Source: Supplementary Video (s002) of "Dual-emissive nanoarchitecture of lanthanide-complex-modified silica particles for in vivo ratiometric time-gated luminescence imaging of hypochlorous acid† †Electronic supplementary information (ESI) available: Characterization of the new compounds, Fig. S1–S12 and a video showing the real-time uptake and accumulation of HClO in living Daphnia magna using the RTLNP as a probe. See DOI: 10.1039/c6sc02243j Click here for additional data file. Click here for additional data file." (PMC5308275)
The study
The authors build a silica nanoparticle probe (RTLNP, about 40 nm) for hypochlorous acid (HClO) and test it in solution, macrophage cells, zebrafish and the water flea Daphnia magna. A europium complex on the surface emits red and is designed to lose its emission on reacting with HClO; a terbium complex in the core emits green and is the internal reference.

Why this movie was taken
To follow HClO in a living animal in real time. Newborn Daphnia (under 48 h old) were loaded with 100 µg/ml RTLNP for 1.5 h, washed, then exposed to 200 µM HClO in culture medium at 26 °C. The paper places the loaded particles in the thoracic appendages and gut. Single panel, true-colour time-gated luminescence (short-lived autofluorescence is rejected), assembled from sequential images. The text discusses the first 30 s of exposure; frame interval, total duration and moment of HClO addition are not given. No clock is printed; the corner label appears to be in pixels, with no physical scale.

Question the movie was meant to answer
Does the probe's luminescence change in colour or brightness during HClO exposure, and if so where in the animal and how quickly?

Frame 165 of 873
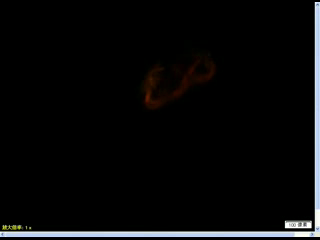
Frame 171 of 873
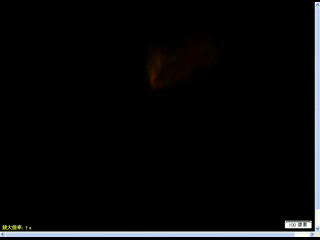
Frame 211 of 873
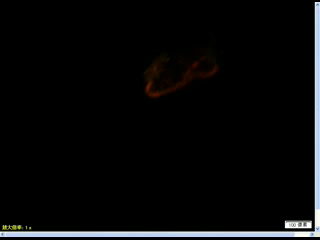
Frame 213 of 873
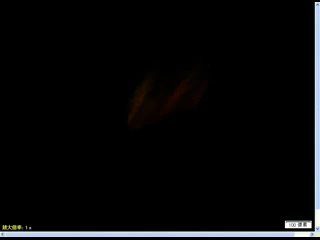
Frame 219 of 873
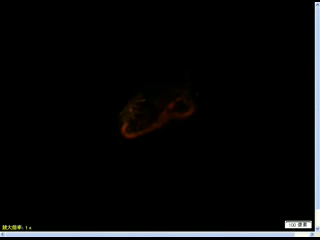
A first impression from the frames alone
Probe reacts on filaments bathed by medium while the midgut stays nearly unreacted beside it. Seen: the filaments start more europium-rich than the gut (terbium-to-europium ratio about 0.20 against 0.29), cross it near frames 131-133 and reach about 1.0, while the gut stays near 0.3. Both lie in the same animal under similar illumination, and the order reverses, so staining differences, bleaching and view angle are weak explanations. Inference: the gut lining, peritrophic membrane, dense contents or arrested swallowing keep HClO from the lumen. The movie would then report a barrier or oxidant sink and not uniform exposure of the animal.

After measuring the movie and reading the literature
Bleach reaches water-flea limbs, hardly the gut
In one filmed water flea exposed to hypochlorous acid, the probe on its filtering limbs turns from red to green while the probe inside its gut stays nearly red, a contrast the authors already show, plot and explain.

A newborn Daphnia fed on the probe carries it on the thoracic limbs, washed by the medium, and packed in the gut. The first reader saw limb filaments turn green while the gut beside them stayed nearly red.

The pixels confirm this in the one animal filmed. Filaments had the lower green-to-red ratio in 49 of 49 measured frames up to 111 and the higher in 303 of 303 from 131. They rose from 0.21 to about 1.1, the gut from 0.28 to 0.36. In the final still pose filament red fell 40% and gut red 7%, with green within 10%. Thresholds and box shifts do not alter the contrast, except at frame 109, where the order is unsafe. The reversal is real, but its exact frame is not known.

Some measurements go against a clean story. The first 77 frames fade slowly: red falls about 15% in filaments and 10% in gut, and ratios creep up 9% and 4%. Bleaching, or early HClO, may therefore add to the rise. It does not explain the later difference between tissues. Brightness also changes between poses, so the net fall of red relative to green, about 81% in filaments and 22% in gut, is approximate. 'Nearly unreacted' is fair for the gut; 'unreacted' is not.

The tests needed for the mechanism are missing: a Daphnia without HClO, proof that gut probe can react, and a swallowing tracer. The likely reading, about 80%, is that less free HClO reaches the gut contents than the limbs; in solution the probe responds within 5 seconds. Why the lumen is spared is untested. Gut lining, antioxidants, arrested swallowing and oxidant consumption by the dense plug all fit, and the titration-like solution curve keeps the last open. A reacted gut rim could not be resolved.

This is the paper's own result. Its text says limbs changed from red to green while the gut 'remained bright red' owing to low HClO, crediting contact with the medium and antioxidants. Fig. 8 maps it, S8 shows it, and S9 plots limbs, foregut and hindgut. The reader's oxidant sink restates the authors' idea; the barrier options are additions without evidence here.

Two inconsistencies deserve a note: 200 µM in the text but 50 µM in the S8 and S9 captions, and hindgut above foregut in the text but below in the S9 legend. Overall: real, already published, low interest.

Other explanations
1) Optical mass: a gut rim reacts but the unreacted core dominates. For: gut is brightest and its R/G does fall. Test: profile across gut was erratic, 0.2-0.4 between neighbouring pixels, hence inconclusive. About 35% as a contributor.
2) Gut probe altered and unable to respond. Untested; red emission intact. About 10%.
3) Photobleaching or slow fade. For: in frames 1-77 filament red drops about 15%, gut 10%, and ratios creep up 9% and 4%; compounded over the movie this could supply part of the rise. Against: the two tissues fade alike there, but filament red later falls 40% against 7% in gut. Early HClO contact cannot be separated from bleaching. About 7% as main cause, 40% as a minor contributor.
4) Probe washing off the limbs. Against: within still poses green holds within about 10% while red falls. About 3%.
5) Pose, focus, threshold, colour compression. Against: the filament rise continues inside every still pose from 173 (rho 0.84-0.94). For: frame 109 order depends on threshold. About 2% for the main contrast; quite possible for the small gut rise and exact crossing frame.

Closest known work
PMC5308275 (opened; the source): same probe, species, contrast and plotted curves. It names contact and antioxidants. Left over: only the untested alternatives of membrane, stopped swallowing or probe acting as sink.
PMC4131140 (opened, passages only): gold particles in neonate Daphnia; cites work finding particles in the gut. Same: gut as particle store. Differs: no oxidant, no reactive probe.
PMC4477941 (search result only): nanoparticles imaged in Daphnia gut; no HClO.
PMC4570993 (search result only): time-gated europium vitamin C probe; not checked further.

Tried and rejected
Saturation: none in gut. Brightness: filament ratio 0.54-0.60 in all bins at frame 225, 1.07-1.25 at 673, but 0.15-0.22 at frame 1, so mild dependence exists, far below the fivefold change. Flat baseline: my first draft said flat; rejected, there is a slow fade. Exact crossing at 131-133: not established, since frame 109 depends on threshold. Reacted gut rim: inconclusive. Gradient to the gut bend (0.46-0.48 v 0.36): not trusted because filaments adjoin. Seven searches showed no separate study of HClO exclusion from the Daphnia gut. No clock, so no rates in seconds.

